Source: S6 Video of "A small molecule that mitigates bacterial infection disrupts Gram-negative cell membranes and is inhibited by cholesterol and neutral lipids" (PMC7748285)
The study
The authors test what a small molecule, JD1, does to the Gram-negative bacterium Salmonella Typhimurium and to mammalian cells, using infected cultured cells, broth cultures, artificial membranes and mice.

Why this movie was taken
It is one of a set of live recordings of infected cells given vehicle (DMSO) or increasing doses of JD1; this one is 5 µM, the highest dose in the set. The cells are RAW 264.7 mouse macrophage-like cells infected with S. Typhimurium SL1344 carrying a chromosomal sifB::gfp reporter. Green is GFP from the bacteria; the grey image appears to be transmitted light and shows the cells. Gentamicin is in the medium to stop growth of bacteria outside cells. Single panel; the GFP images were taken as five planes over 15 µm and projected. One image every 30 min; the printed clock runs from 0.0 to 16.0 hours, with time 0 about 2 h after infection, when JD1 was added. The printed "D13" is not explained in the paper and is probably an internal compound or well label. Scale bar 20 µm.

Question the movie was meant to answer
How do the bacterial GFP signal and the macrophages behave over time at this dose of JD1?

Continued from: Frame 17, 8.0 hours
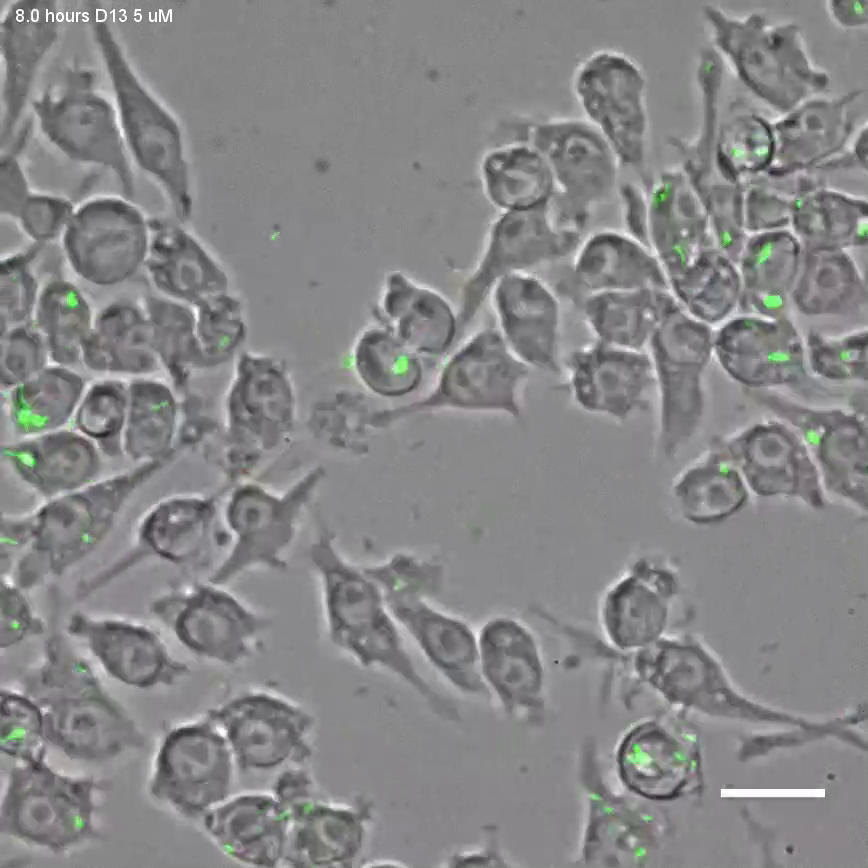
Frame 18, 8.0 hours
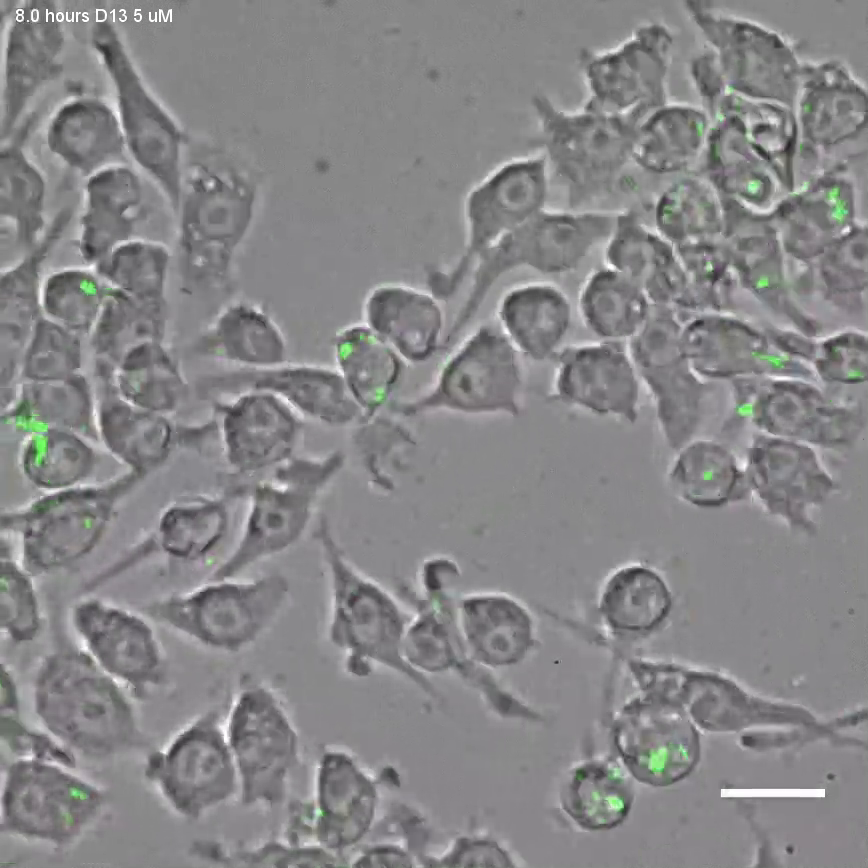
The infected macrophages are still recovering their shape and dividing. The pale, granular host at lower right has apparently contracted back into a compact sphere beside its partner, with bright foci inside. This supports extreme spreading over death. The partner remains whole, though coarsely granular, and its scattered patches are now gathered into one dominant mass. On the left, smaller cells occupy the place of the banded sphere, probably its daughters after mitosis.

In the infected daughter at the centre, the single patch has given way to several foci around the periphery. The ghost's focus is no longer distinct outside it, so one of these foci could be engulfed bacteria, but adhesion or overlap cannot be excluded. Its sister still shows no GFP.

The right-hand cluster is mixed: one spread host holds a broad, clumped patch, a round neighbour only dim, dispersed puncta, and a small dark granular body could be a dying cell. Bacteria therefore persist unevenly, without general clearance or overgrowth. The clock repeats 8.0, but the movement suggests about 8.5 h.

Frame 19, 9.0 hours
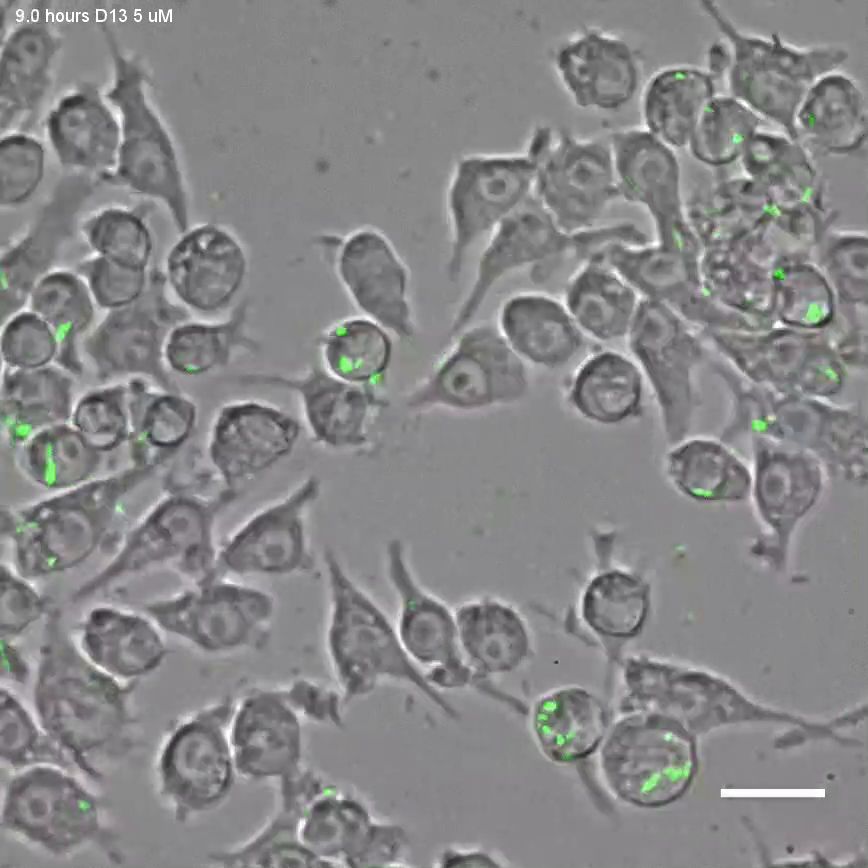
Host division keeps partitioning the infection while the bacteria keep their GFP. On the left, two pairs of small, smooth macrophages lie pressed together, probably fresh daughters; in the pair containing a bright focus, only one cell carries it. The flat, vesicle-rich macrophage nearby has apparently rounded into a large, vacuolated sphere, from either mitotic rounding or stress. Further down, a broad bacterial patch has narrowed into a straight streak about 8 µm long and 2 µm wide. This is too long for a typical single *Salmonella* and looks wide for a single filament, so an aligned group is the likelier reading, though blur widens it.

The infected central daughter has rounded around compact patches, but one focus still sits just outside it, which weakens my suggestion that the ghost's bacteria were engulfed. The ghost is gone, perhaps cleared by the neighbour now there.

In the right-hand cluster, two adjoining hosts look coarse and bubbly with puncta at their edges: probable vacuolation or early death. At lower right, both spheres remain whole and brightly infected.

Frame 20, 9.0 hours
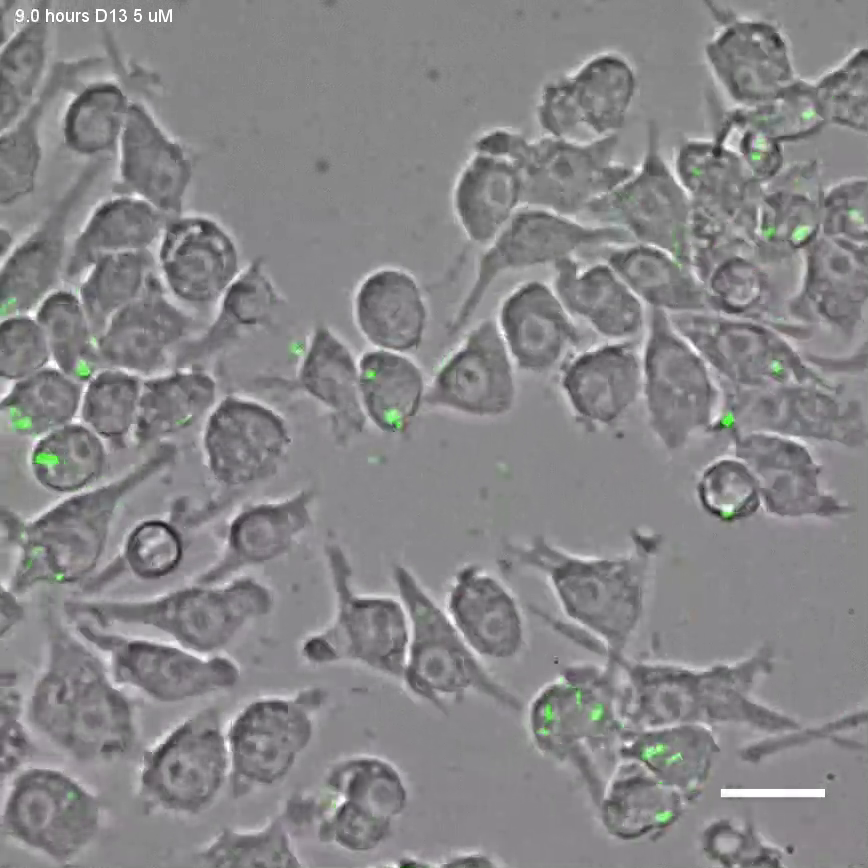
Infected macrophages keep dividing, and here a division shares out bacteria to both daughters. The large sphere at lower right has been replaced by two cells pressed together, both carrying bright rod-like foci, so its long rounding was probably preparation for mitosis. Its infected partner has flattened into a broad, granular shape with its foci still distinct, consistent with respreading, as it did before.

On the left, the bacterial streak has become a short, broad patch. This favours a regrouping cluster over a single rigid filament, although a change in orientation could contribute. Nearby, a spindle-shaped host has rounded around a pale centre crossed by a band, probably entering mitosis.

In the right-hand cluster, the two bubbly hosts have lost their clear outlines, leaving granular material and a small round body with little GFP. Death is likely but crowding obscures their fate. Neighbours still hold foci, so GFP loss is local rather than population-wide. The clock repeats 9.0; this is probably about 9.5 h.

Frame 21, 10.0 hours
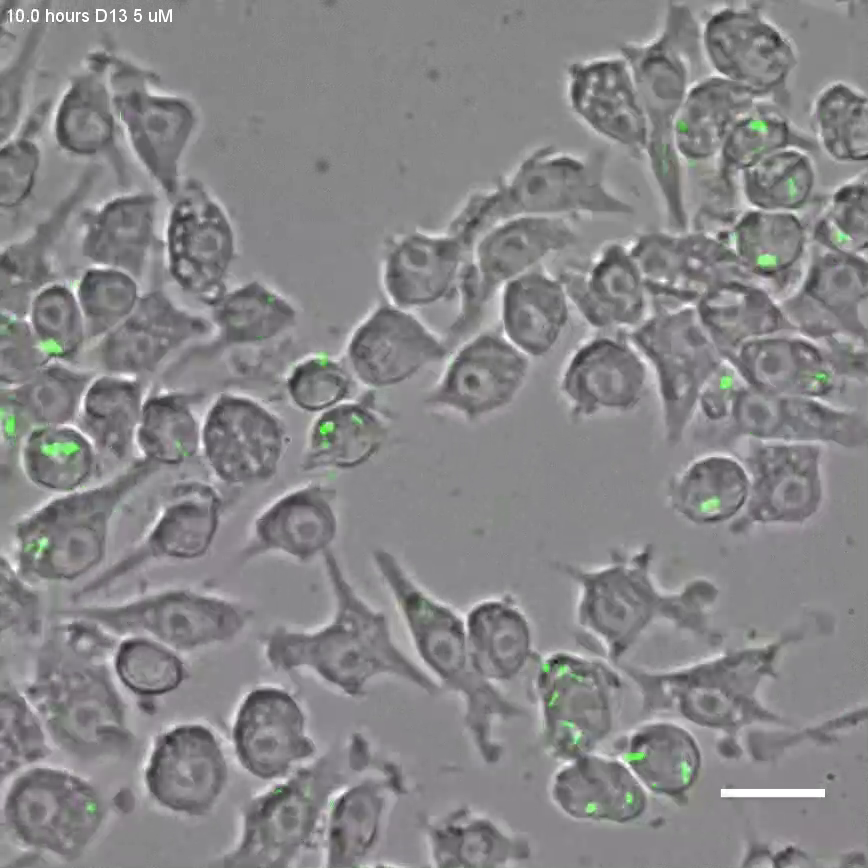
The bacteria keep their GFP in hosts that are mostly still intact. At lower right, the two probable daughters have rounded apart, both carrying foci, which supports inherited infection. Their neighbour has contracted again from its flattened state into a compact cell with many distinct rods. On the left, the regrouped patch in a round macrophage has become broader and brighter. Slow replication or continued sifB expression fits, but host rotation could also expose more of the cluster.

The central sisters have separated: one is spread with no visible GFP, the other still holds several foci. Beside them, a contracted macrophage now has a GFP speck at its rim, probably the one formerly outside; attachment is clearer than uptake.

The banded cell's place holds an elongated macrophage with no clear daughter pair, so mitosis is unconfirmed. The large vacuolated sphere has elongated without visibly dividing, favouring vesicle accumulation over mitotic rounding. In the right-hand cluster, several intact, infected round macrophages now lie near the suspected deaths, making those deaths less certain.

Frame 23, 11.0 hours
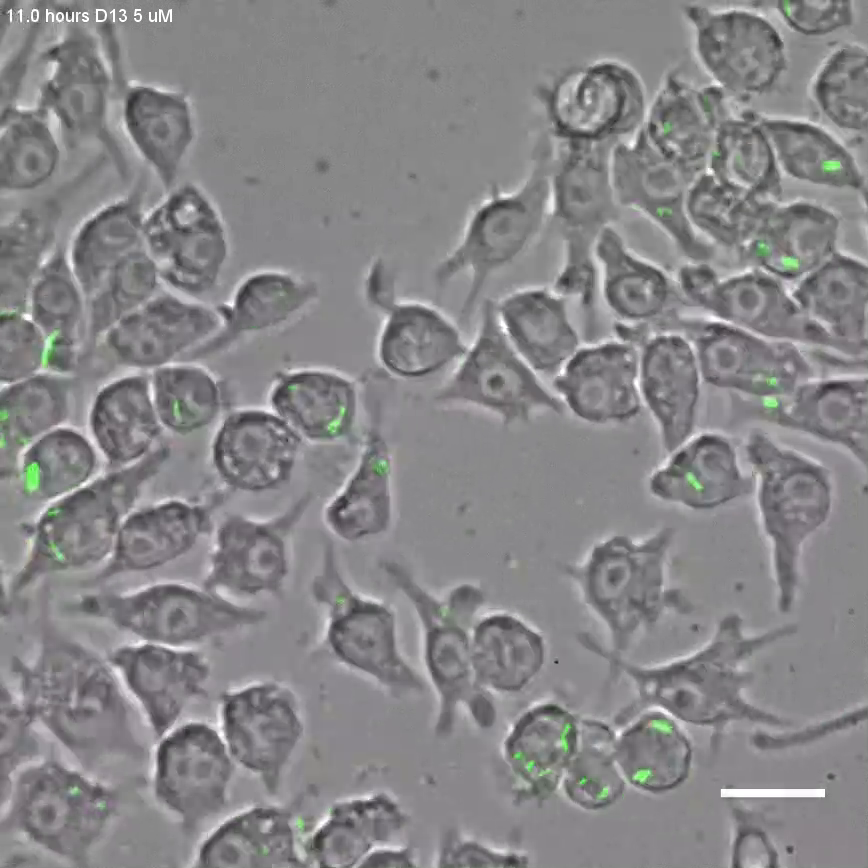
The bacteria retain bright foci about 11 h into treatment, but their total signal has turned downward: GFP across the field is now about a quarter below its level at 8 h. Slower sifB expression or bacterial loss would explain this; bleaching or movement out of focus could add to it. On the left, the bright patch turned from lying across its round macrophage to a compact bar at the margin. This weakens the growth I suggested from its earlier broadening; orientation explains much of it. At lower right, the multi-rod host spread and then contracted again, keeping its rods, and the two probable daughters also remain infected.

Host damage stays local. The isolated infected macrophage has respread with its focus inside, and the heavily vacuolated cell on the left now has one large pale vacuole, perhaps fused vesicles, yet remains whole. A GFP-poor, vesicle-rich macrophage above the right-hand cluster has probably become a sharply outlined sphere with a pale crescent: swelling, mitotic rounding or overlap.

The former ghost's speck is no longer distinct. A round macrophage nearby holds bright foci, but it may be the infected daughter having moved, so uptake remains unproven.

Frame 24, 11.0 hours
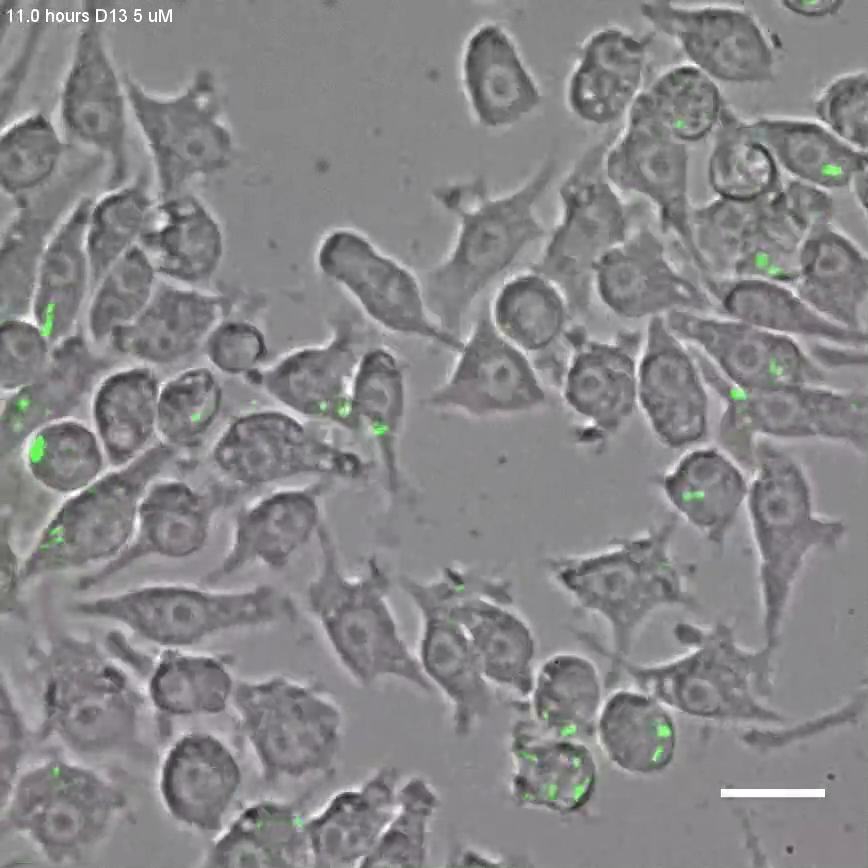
The bacteria remain as GFP-positive clusters while their hosts stay mobile, and the signal is still being rearranged rather than clearly expanding. On the left, the compact bar keeps its size and brightness against the margin of a now rounder macrophage. At lower right, all three hosts keep foci, although the multi-rod host looks coarser. The two infected macrophages left of centre have come together with their foci near the shared border; that is contact, not evidence of transfer.

The swollen sphere above the right-hand cluster was probably not dying: a vesicle-rich cell and a smooth, elongated neighbour now lie there, fitting either division or separation of overlapping cells. A similar crescent-bearing sphere has appeared within the cluster, where an infected neighbour has become flat and indistinct, through spreading or early damage.

At lower left, an angular macrophage has rounded into a two-lobed body, possibly in division. A vesicle-rich sphere has elongated again, so vesicle accumulation there did not stop spreading. The repeated clock probably means 11.5 h.

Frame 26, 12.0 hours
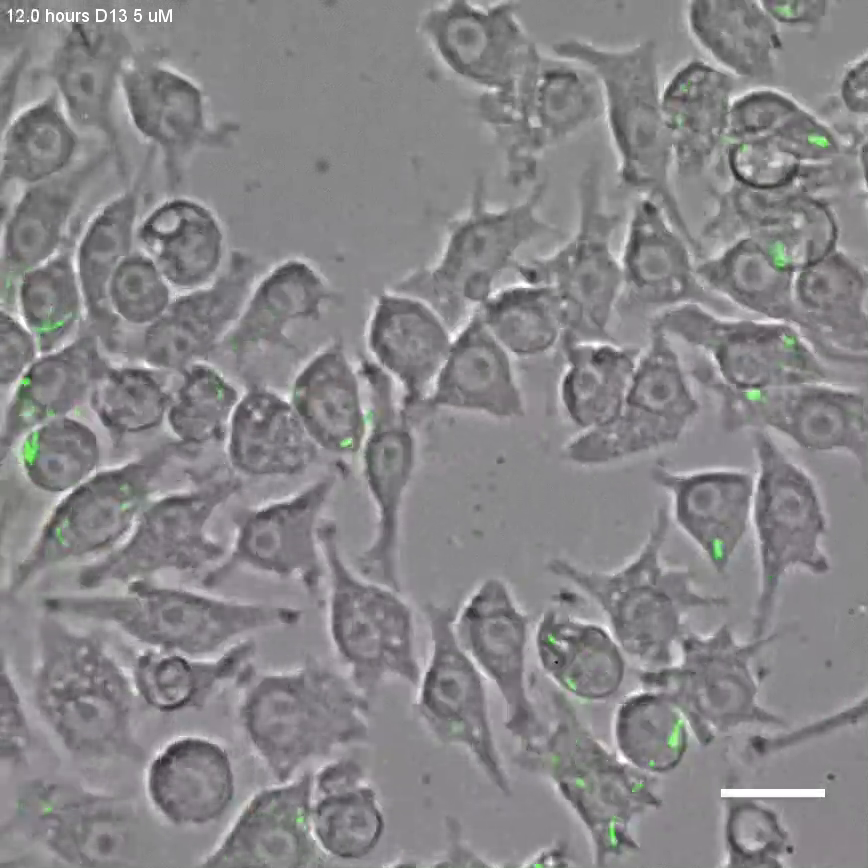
The bacteria persist as separate foci and still do not fill any host. At lower right, the multi-rod macrophage has flattened again, spreading its rods through a wide, ruffled cell. No single focus there has grown, so its earlier crowded look owed much to host contraction. The two daughters remain whole and infected. On the far left, a thick bar has become a thin, curved line along its host's edge, probably bacteria realigned as the cell rounded, though some GFP loss is possible.

Host condition is diverging. An infected round macrophage right of centre has spread into a crisp triangle with its focus near the tip. In the right-hand cluster, the flat infected host's place now holds a swollen, pale, thin-rimmed sphere with GFP at its border, suggesting ballooning before lysis or a giant vacuole.

The two-lobed body at lower left has become a small ringed body within an elongated outline, so the division I suggested is unsupported; shrinkage or overlap is possible. The repeated clock probably means 12.5 h.

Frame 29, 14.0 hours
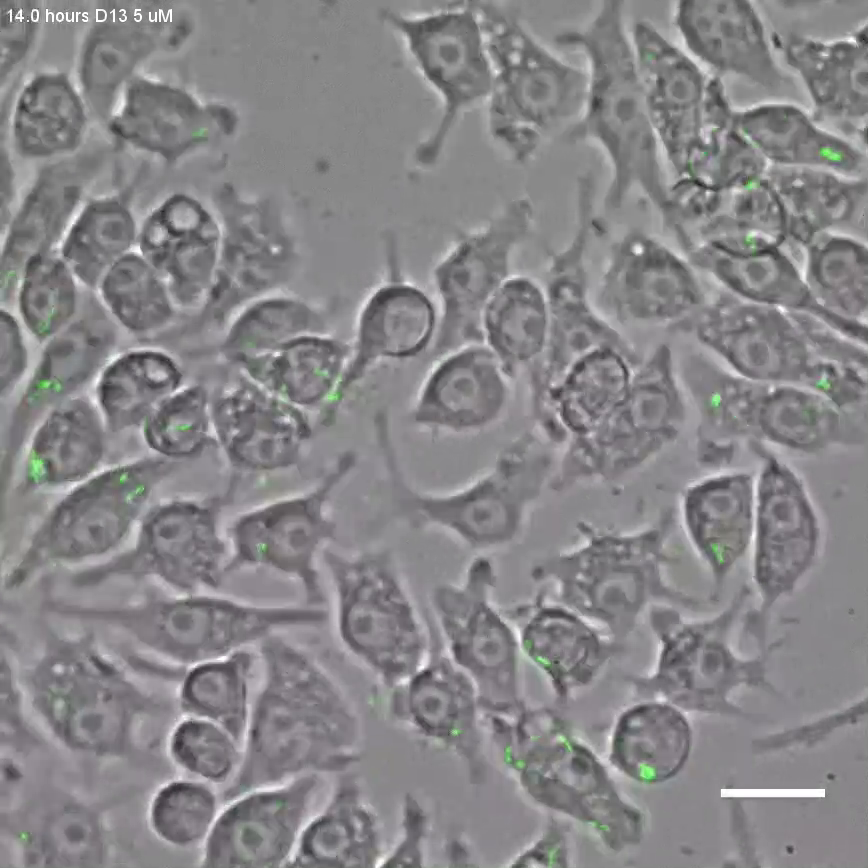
The bacteria remain GFP-positive, but their total signal is now under half of its 8 h level, and several bright groups have become weaker or more fragmented. On the far left, the curved line became a straight bar and then a few dim, short puncta; the focus in the triangular macrophage has broken into a smaller, fainter patch. Loss of bacteria or falling sifB expression is the likelier cause of so broad a fall, though dispersal or tilting could also dim single groups. At lower right, the multi-rod host keeps its scattered rods, so clearance is incomplete.

Hosts are increasingly vacuolated. On the left, one macrophage has gained a large pale vacuole, another a bubbly cytoplasm, and a third still carries big vacuoles, all without losing their outlines. JD1, infection or time in culture could cause this. The swollen sphere in the right-hand cluster has changed shape among its overlapping neighbours, but a sharply rimmed sphere with GFP at its border is still there, so ballooning before lysis is not supported.

At lower left, a GFP-poor sphere probably divided into two small, round cells. The ringed body above it apparently respread, arguing against the shrinkage I suggested.

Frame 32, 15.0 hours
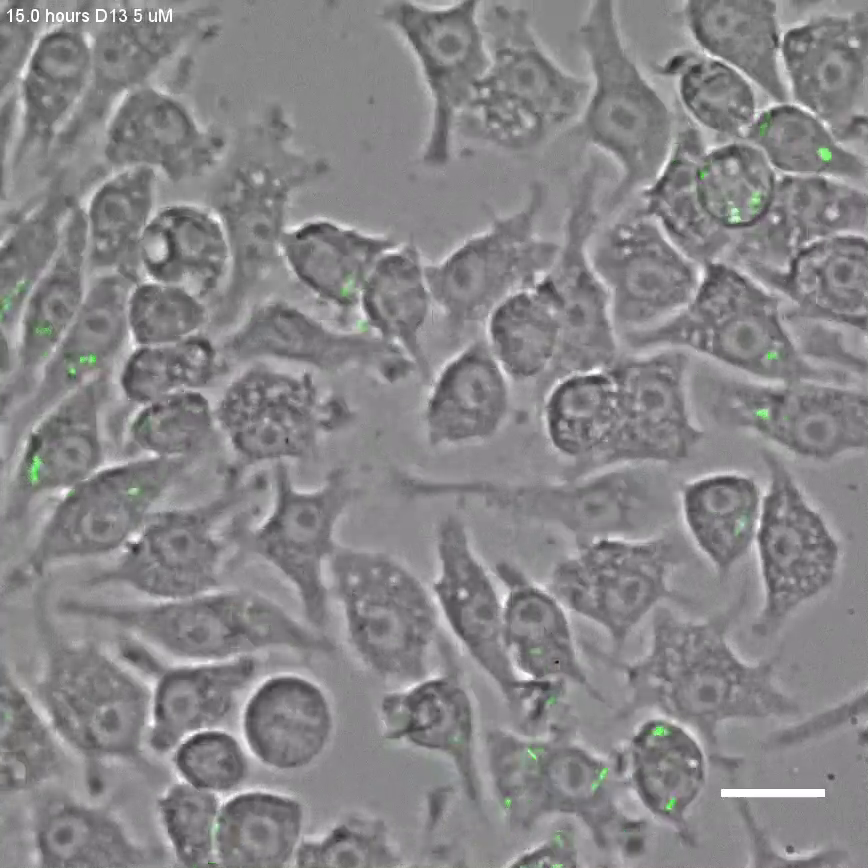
The bacterial signal has levelled off well below its 8 h level, with losses in some hosts and persistence in others, while most hosts stay intact. At left, the bright marginal patch persists, but the elongated macrophage beneath it has only small specks where it held several rods, and the nearby angular host has lost its visible focus. GFP is usually stable, so shut-off alone should fade slowly; bacterial lysis or degradation is plausible, but release or loss of focus is not excluded.

At lower right, the round macrophage's single focus has given way to groups near opposite ends, while its broad neighbour has fewer clear rods. An infected macrophage at left centre has crawled about 20 µm to meet another cell, and a GFP speck travels at its rim, favouring attachment over a free particle.

A spread, GFP-poor host has become a large sphere with a faint band, probably mitotic. In the right-hand cluster, sharply outlined spheres, one infected, remain whole. Vacuolated hosts remain whole too. The repeated clock probably means 15.5 h.

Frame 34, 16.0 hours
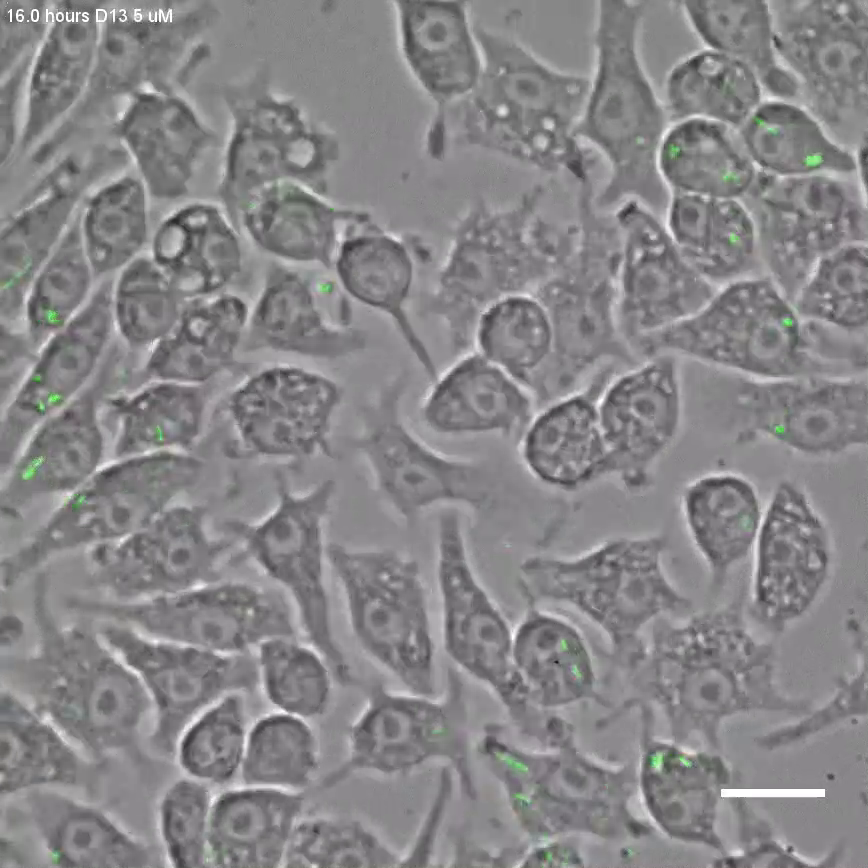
The infection ends contained but not cleared. At lower right, hosts still carry bright rods, and a nearby rounded macrophage shows two where it had one weak streak, through continued sifB expression, refocusing or acquisition of adjacent bacteria. The infected macrophage at left centre has crawled away and its compact focus has given way to faint, diffuse patches: bacterial breakdown, or dispersal out of focus. The GFP speck stayed behind, so I was wrong to favour firm attachment.

Most hosts remain viable. The banded, GFP-poor sphere divided into two small round cells, confirming mitosis. In the right-hand cluster, overlapping spheres have separated into intact, infected macrophages. Vacuolation continues, with large pale vacuoles now in two more macrophages.

Over 16 h, no macrophage filled with bacteria, one clearly lysed, and total GFP ends near 40% of its 8 h level. In the vehicle movie, several hosts fill solidly with GFP and the final total is more than 50 times higher, although hosts there control bacteria and divide too. JD1 is therefore the likely cause of the containment, with only one field per dose seen here. Whether the bacteria are dying or merely not growing cannot be read from GFP alone.

